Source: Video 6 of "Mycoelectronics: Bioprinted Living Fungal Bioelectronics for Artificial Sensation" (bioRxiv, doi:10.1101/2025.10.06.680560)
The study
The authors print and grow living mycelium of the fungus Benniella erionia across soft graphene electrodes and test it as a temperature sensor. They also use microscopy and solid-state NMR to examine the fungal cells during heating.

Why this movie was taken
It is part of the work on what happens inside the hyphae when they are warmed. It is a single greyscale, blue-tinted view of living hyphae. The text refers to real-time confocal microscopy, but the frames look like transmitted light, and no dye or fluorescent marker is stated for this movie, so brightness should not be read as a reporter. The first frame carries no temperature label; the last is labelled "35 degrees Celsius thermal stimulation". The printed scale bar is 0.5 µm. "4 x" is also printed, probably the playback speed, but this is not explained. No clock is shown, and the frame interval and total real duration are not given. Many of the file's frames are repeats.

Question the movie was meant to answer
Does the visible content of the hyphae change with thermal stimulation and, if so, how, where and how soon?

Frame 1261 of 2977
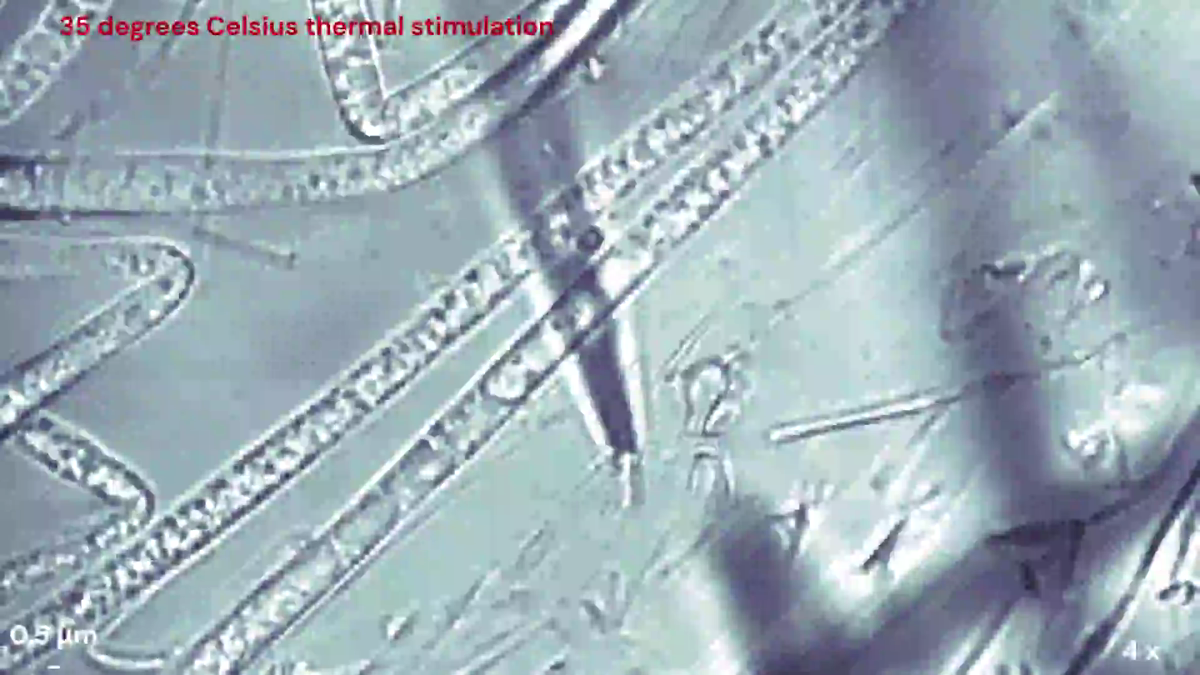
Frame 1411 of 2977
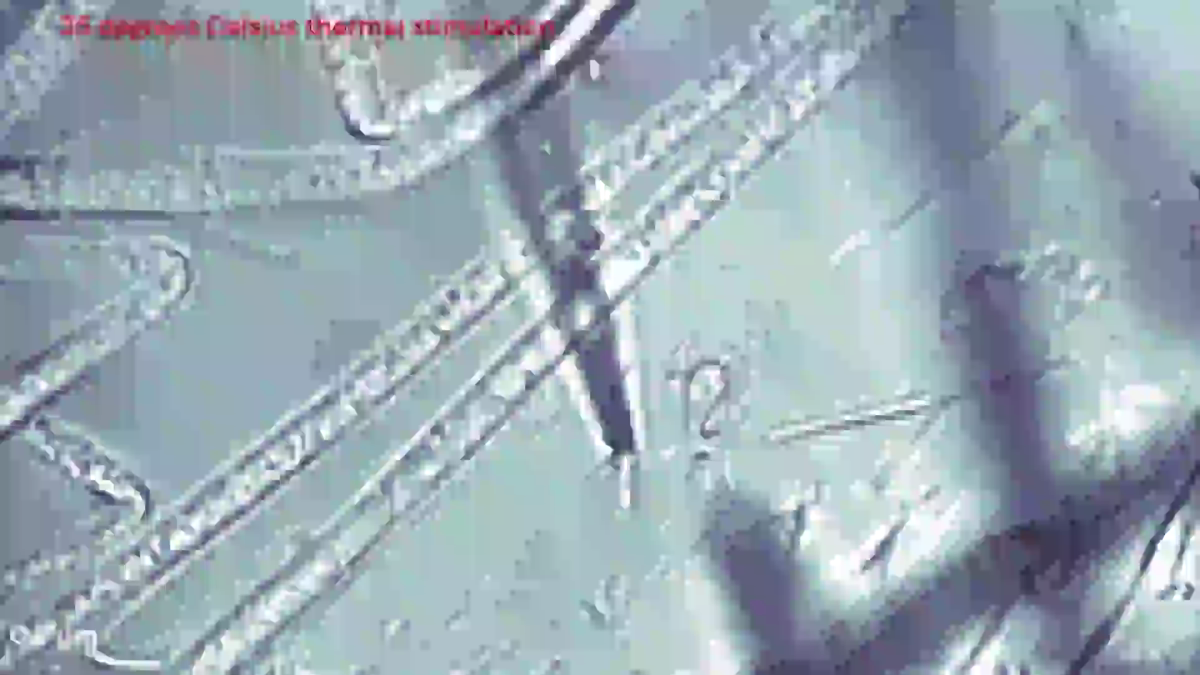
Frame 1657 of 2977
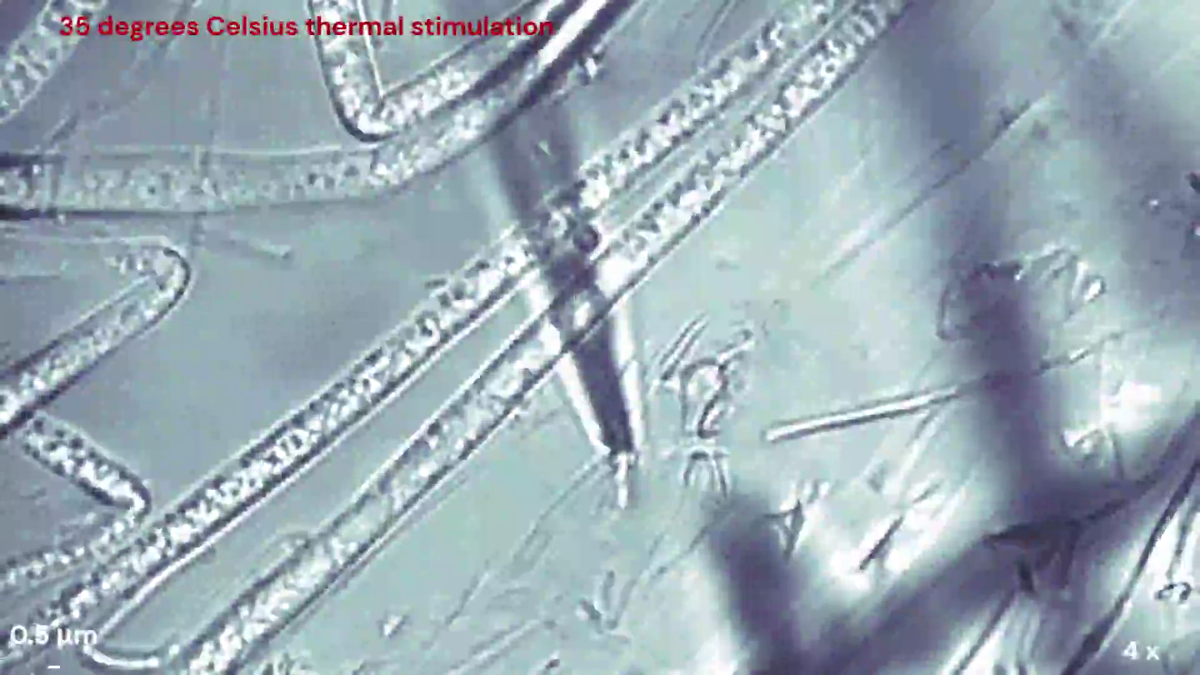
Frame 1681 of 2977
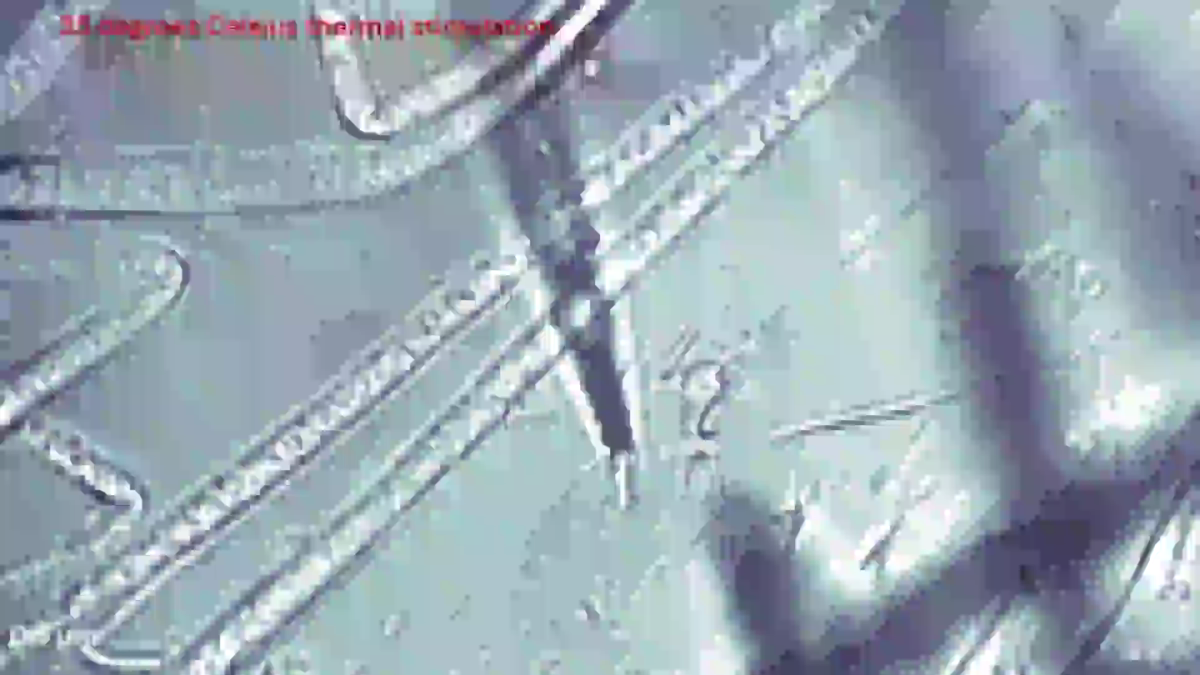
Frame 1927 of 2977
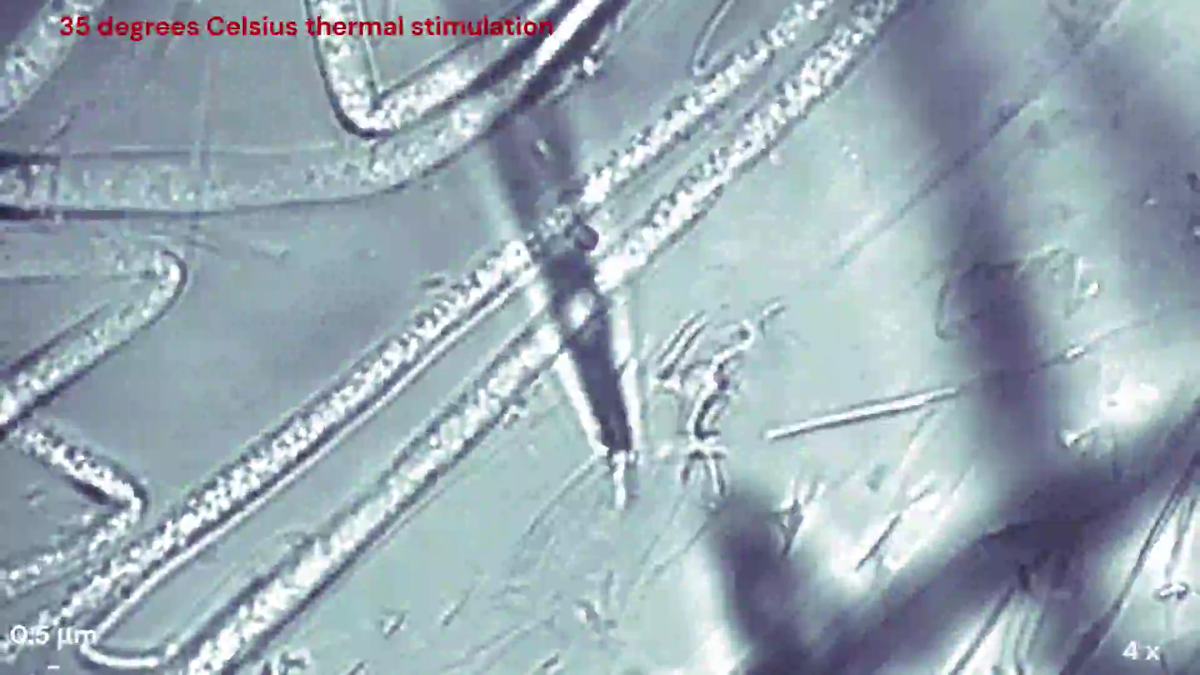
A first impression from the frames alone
Contents of two neighbouring hyphae slide in opposite directions toward the same crossing, at different times. Seen: granules in the first hypha keep their order and slide toward the crossing, speeding up in steps from about frame 1260 and fading near 2470. From about 2350 the far contents of the second hypha slide the opposite way, also toward the crossing, until about 2730. Granules in the gently curved hypha show no comparable slide while they can be followed. Stage drift or focus change cannot move neighbouring contents oppositely. Established: pressure differences can drive bulk flow in hyphae with few cross-walls. Inference: the crossing region may act as a sink, through local water loss, a hidden branch or hyphal fusion, or uptake into the overlying body if it is a connected hypha. A local sink in a heated network is not explained by the background.

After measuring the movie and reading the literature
Contents slide in three warmed fungal threads
In one view of warmed fungal threads the contents of three of the four threads measured slide along inside them, in directions that differ from thread to thread and in one case reverse, while no single point that draws them in could be shown and the cause, possibly drying, is untested.

What could not be tested comes first. There is one field, one run, no unheated or sealed control, no z-stack and no clock. Neither of the two other movies opened shows granules. Any cause is therefore inference.

The sliding itself is real, in 3 of the 4 hyphae measured. Background drift is only 1-2.5 px per segment. Granules in the first long hypha move together, in order, toward the upper right. Their speed rises gradually from about 1.5 to about 10 px per 100 frames by frames 1981-2196 and is zero after about 2500. The upper part of the second hypha moves the other way from about 2230. The curved hypha does not slide. Two corrections: the slide precedes the heating label at frame 711, and the apparent steps coincide with re-coded frames.

A sink at the crossing is not supported, though not excluded. The first hypha's contents continue beneath and past the shadow at 3-5 px per 100 frames. The lower part of the second hypha brings nothing in. A hairpin hypha some 400 px away has contents that run round its bend and then reverse at about 2230, with no crossing; it is the only one of four that reverses. Against my reading, the first hypha does slow near the crossing. Synthetic granules moved at 10 were recovered as 7-9 at x 510, 550 and 570, where real ones gave 3.3-4.7, so the slowing there is partly real. Further on, the control fails and nothing can be said.

My best reading, at about 50%, is pressure-driven flow as the preparation dries. The background darkens and pale patches with dark halos spread late. The widths are mixed: all six stations narrow slightly, by 3-7%, up to frame 1926, but by 2196 only two of six are clearly narrower and two are wider. Ordinary bulk flow unrelated to heat is the main rival.

The paper uses this field for vacuole fusion and lipid droplet growth, with before and after frames in fig. S13; Fig. 3 plots no flow, and the passages found mention no sliding or drying. The after frame shows the same halos, so drying or focus should be excluded before it is read as fusion. Passive bulk transport in multinucleate hyphae is known (nearest), and drying hyphae shrink. What is left as new is one more example, in one field of this fungus.

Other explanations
1. Ordinary bulk flow or streaming unrelated to heating or drying: about 25%. For: present before the label; reversals are common in hyphae with few cross-walls. Against: fourfold to sevenfold acceleration in A and final arrest around the change in hyphal optics.
2. Local sink or local change at the crossing (hidden branch, fusion, cross-wall, constriction, local water loss): about 13%. For: A and B's upper part both move toward it; part of A's slowing at x 510-570 exceeds what the tracker control reproduces. Against: A's contents continue past it; B's lower part brings nothing in; A and B overlap only briefly; the hairpin slides and reverses with no crossing. Not excluded without a z-stack.
3. Specific heat response (vacuole enlargement pushing contents): about 10%. For: the paper's claim. Against: no onset at the label; granules keep order while sliding. No unheated control.
4. Stage drift, focus or compression as the cause of the slides: under 2%; debris moves 1-2.5 px per segment and neighbours move oppositely.

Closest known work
Nearest opened: PMC6775453 (passages): Phytophthora nuclei dragged passively with cytoplasm in branched multinucleate hyphae, with bidirectional nuclear movement. Same: bulk transport, differing directions. Differs: organism, no heating or drying. Left as new: only that such a slide, with one reversal, is visible in one heated Benniella field. Others: PMC2694278 (opened), commentary on fast Neurospora streaming citing Lew 2005 on mass flow; no heating. PMC10964749 (passages), reversible cytoplasmic retraction in arbuscular mycorrhizal hyphae; with septa and slower (single steps 30 min at fastest). PMC12536064 (passages), lichen hyphae shrink and flatten on desiccation; no flow imaged. PMC5467244 (one passage), hyphae translocate water in dry conditions; no intracellular imaging. PMC2794216 and PMC3740868: sought but not in the open collection; known only by title.

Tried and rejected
Fixed-axis kymographs and fixed-path ribbons mixed A with B at the upper right because hyphae drift about 22 px; replaced by drift-following paths. A's negative values at x>780 after 2250 are treated as contamination from B. The claim that the tracker alone explains A's slowing was withdrawn: the control recovers 7-9 at x 510, 550 and 570, where the real value is 3.3-4.7. Width after frame 2300 rejected because wall contrast inverts. No real-time speed: frame interval not stated and '4 x' unexplained. The movie's 0.5 um bar is about 12 px.

